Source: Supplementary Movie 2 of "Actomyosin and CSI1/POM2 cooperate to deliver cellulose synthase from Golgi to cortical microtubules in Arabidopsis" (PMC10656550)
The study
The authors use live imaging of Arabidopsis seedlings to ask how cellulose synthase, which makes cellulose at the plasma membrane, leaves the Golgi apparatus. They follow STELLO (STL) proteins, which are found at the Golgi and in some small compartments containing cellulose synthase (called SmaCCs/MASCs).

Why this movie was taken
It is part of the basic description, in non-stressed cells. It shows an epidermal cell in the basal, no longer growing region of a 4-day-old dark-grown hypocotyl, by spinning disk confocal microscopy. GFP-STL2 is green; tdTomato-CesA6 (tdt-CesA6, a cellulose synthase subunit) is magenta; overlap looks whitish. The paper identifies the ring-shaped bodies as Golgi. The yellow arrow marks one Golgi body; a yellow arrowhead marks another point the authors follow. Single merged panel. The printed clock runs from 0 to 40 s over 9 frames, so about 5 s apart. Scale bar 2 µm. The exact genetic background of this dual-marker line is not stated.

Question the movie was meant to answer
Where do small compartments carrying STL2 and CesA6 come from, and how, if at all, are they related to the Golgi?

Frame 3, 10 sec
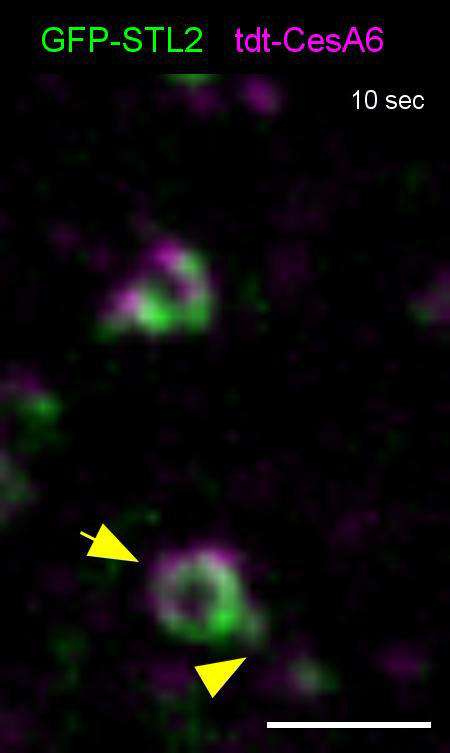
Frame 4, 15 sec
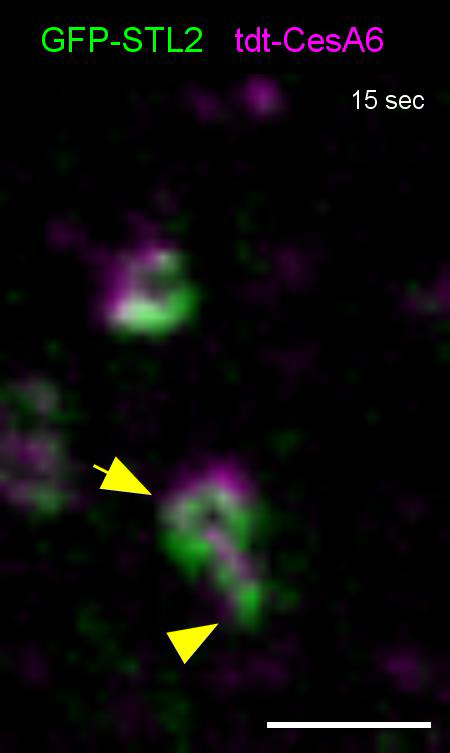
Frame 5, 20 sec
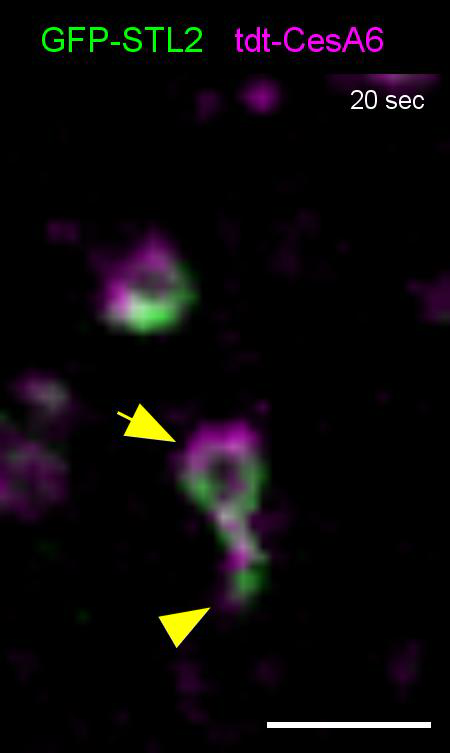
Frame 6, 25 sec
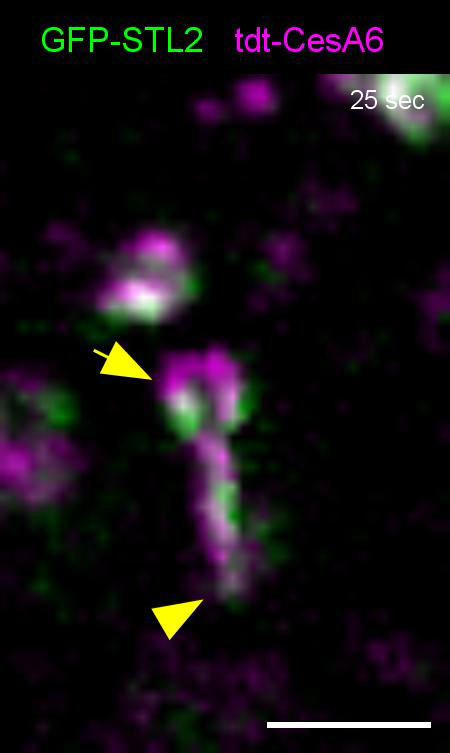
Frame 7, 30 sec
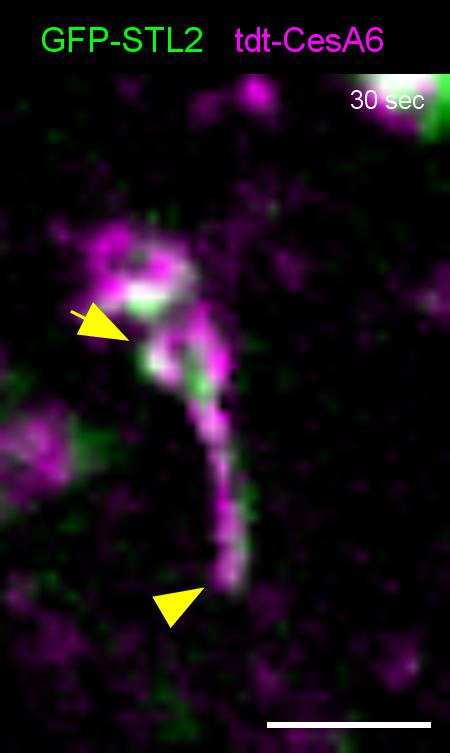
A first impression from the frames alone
A Golgi body draws out an STL2- and CesA6-bearing tubule, which apparently breaks and leaves a small compartment with both proteins. The frames show a bulge at 10 s, a tubule continuous with the ring from 15 to 30 s (about 2.3 µm at its longest), and a compact body with both markers far from the ring at 35-40 s. Budding of coated vesicles is the usual picture of Golgi exit. Here a length of Golgi membrane seems to be pulled out and severed, so a Golgi-resident protein leaves together with its partner. That this is a route of CesA exit is inference. The bulge could have begun as a docked body, and the break fell between frames.

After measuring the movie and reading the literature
Golgi pulls out a tube that breaks off
In one filmed plant cell, a moving Golgi body draws out a thin membrane tube carrying a cellulose-making enzyme and its partner, and when the tube disappears a dot carrying both proteins stays near where its tip was; this is the main result of the source paper.

This movie holds one event, and it cannot test what anchors the tubule, whether the membrane truly divides, or where the dot goes. Within that limit the first reader's description is confirmed.

A Golgi body with STL2 and CesA6 shows a bulge at about 10 s, then a tail. My first trace of the tail strayed onto the yellow arrowhead. Retraced with the arrowhead masked, the tail lengthens from about 1.1 to 2.4 um between 15 and 30 s and stands well above its flanks. Both markers lie in it, although STL2 dips at one point at 30 s and CesA6 is weak at one point at 15 s. The tip drifts 0.42 um, so it is slow and not fixed. At 35 s the former path is at background. The ring is still visible, and a dot with both proteins lies 0.22 um from the last tip, above the local noise maximum in both channels at 35 and 40 s.

Tails occur in 5 of 5 other movies I opened, and a separate dot follows in 3 of 5. One of five shows the tail going without a dot. In the SYP32 movie the tails carry STL2 but no visible SYP32.

The best explanation is held Golgi membrane, stretched by Golgi movement and broken. The mechanism rests on the paper's other experiments: 42 of 71 tails rupture and 29 of 71 do not; in csi1-3 mutants 0 of 35 rupture; with less myosin, rupture is rarer and reversal commoner. A body docked beforehand remains possible, because a faint spot lies near the ring at 10 s, with CesA6 close to noise. A tubule out of focus is unlikely but not excluded. Green-magenta offsets should not be read as sorting: the two colours were recorded one after the other, and display levels vary by frame.

The paper reports all of this. Its abstract and results state it, and Fig. 1j,k plots this same event. Figs 2-5 and Supplementary Figs 3 and 4 add counts, mutants, controls and insertion events. A reviewer called the original evidence for delivery to the plasma membrane circumstantial; the authors answered with the insertion events. The last three time labels of Fig. 1j run one frame later than the movie's clock.

One hint is left: the dot holds about 40-50% of the tail's share of local signal. With one event and rescaled display it cannot be claimed. The finding is real, well read, and already the paper's headline.

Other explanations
1. A body already docked before the tubule, with a tether between: 0.08. For: a separate faint spot near the ring at 10 s (STL2/CesA6 peak 77/57; CesA6 barely above the local maximum of 51); authors' reply says earlier papers saw Golgi-SmaCC association or pausing. Against: tails in Movies 5-7 appear to grow from the ring. Not excluded; needs photoconversion or fast 3D. 2. Tubule still connected but out of focus or too thin and dim: 0.03. For: single plane; 5 s gap. Against: ring and dot both remain visible while the path is at background; Fig. 1k kymograph shows two separate tracks afterwards. 3. Motion smear or channel lag: about 0.01 for the tubule, seen in each channel alone; but a fair account of the green-magenta offset, since the authors recorded the colours one after the other on one camera. 4. TGN tail: low on the published panel, where SYP61 does not overlap tail or dot (Supplementary Fig. 3d); Movie 4 not opened.

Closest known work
PMC10656550 (source; opened): same event, same reading, with counts, controls and mutants. Nothing in the first reader's finding is left as new. Nearest other paper opened: PMC4906169 (Zhang 2016; keyword passages only): STL1/2 as Golgi proteins affecting CesA trafficking; it mentions SmaCCs/MASCs as post-Golgi vesicles, and the passages returned contain no tail or rupture. Gutierrez 2009 and Crowell 2009 (PMC2685615), not opened: per the authors' reply, they saw Golgi bodies associated with SmaCCs or pausing near MASCs and read this as connection or association. PMC8745698, seen only in search 22: actin and myosin XI in CESA vesicle tethering, a later step. PMC7997971, seen only in search 31: cargo zones of the plant TGN.

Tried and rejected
First ridge trace: its end ran onto the yellow arrowhead; discarded and redone. Neighbour-normalised ratio of a check: reference overlapped the arrowed Golgi; replaced. Defocus, single-channel artefact and noise as explanations: disfavoured, defocus not excluded. STL2:CesA6 ratio along the tubule (more magenta at 30 s): not pursued, channels are sequential and levels change by frame. 10 s spot as a pre-existing compartment: one frame, CesA6 near noise, undecided.

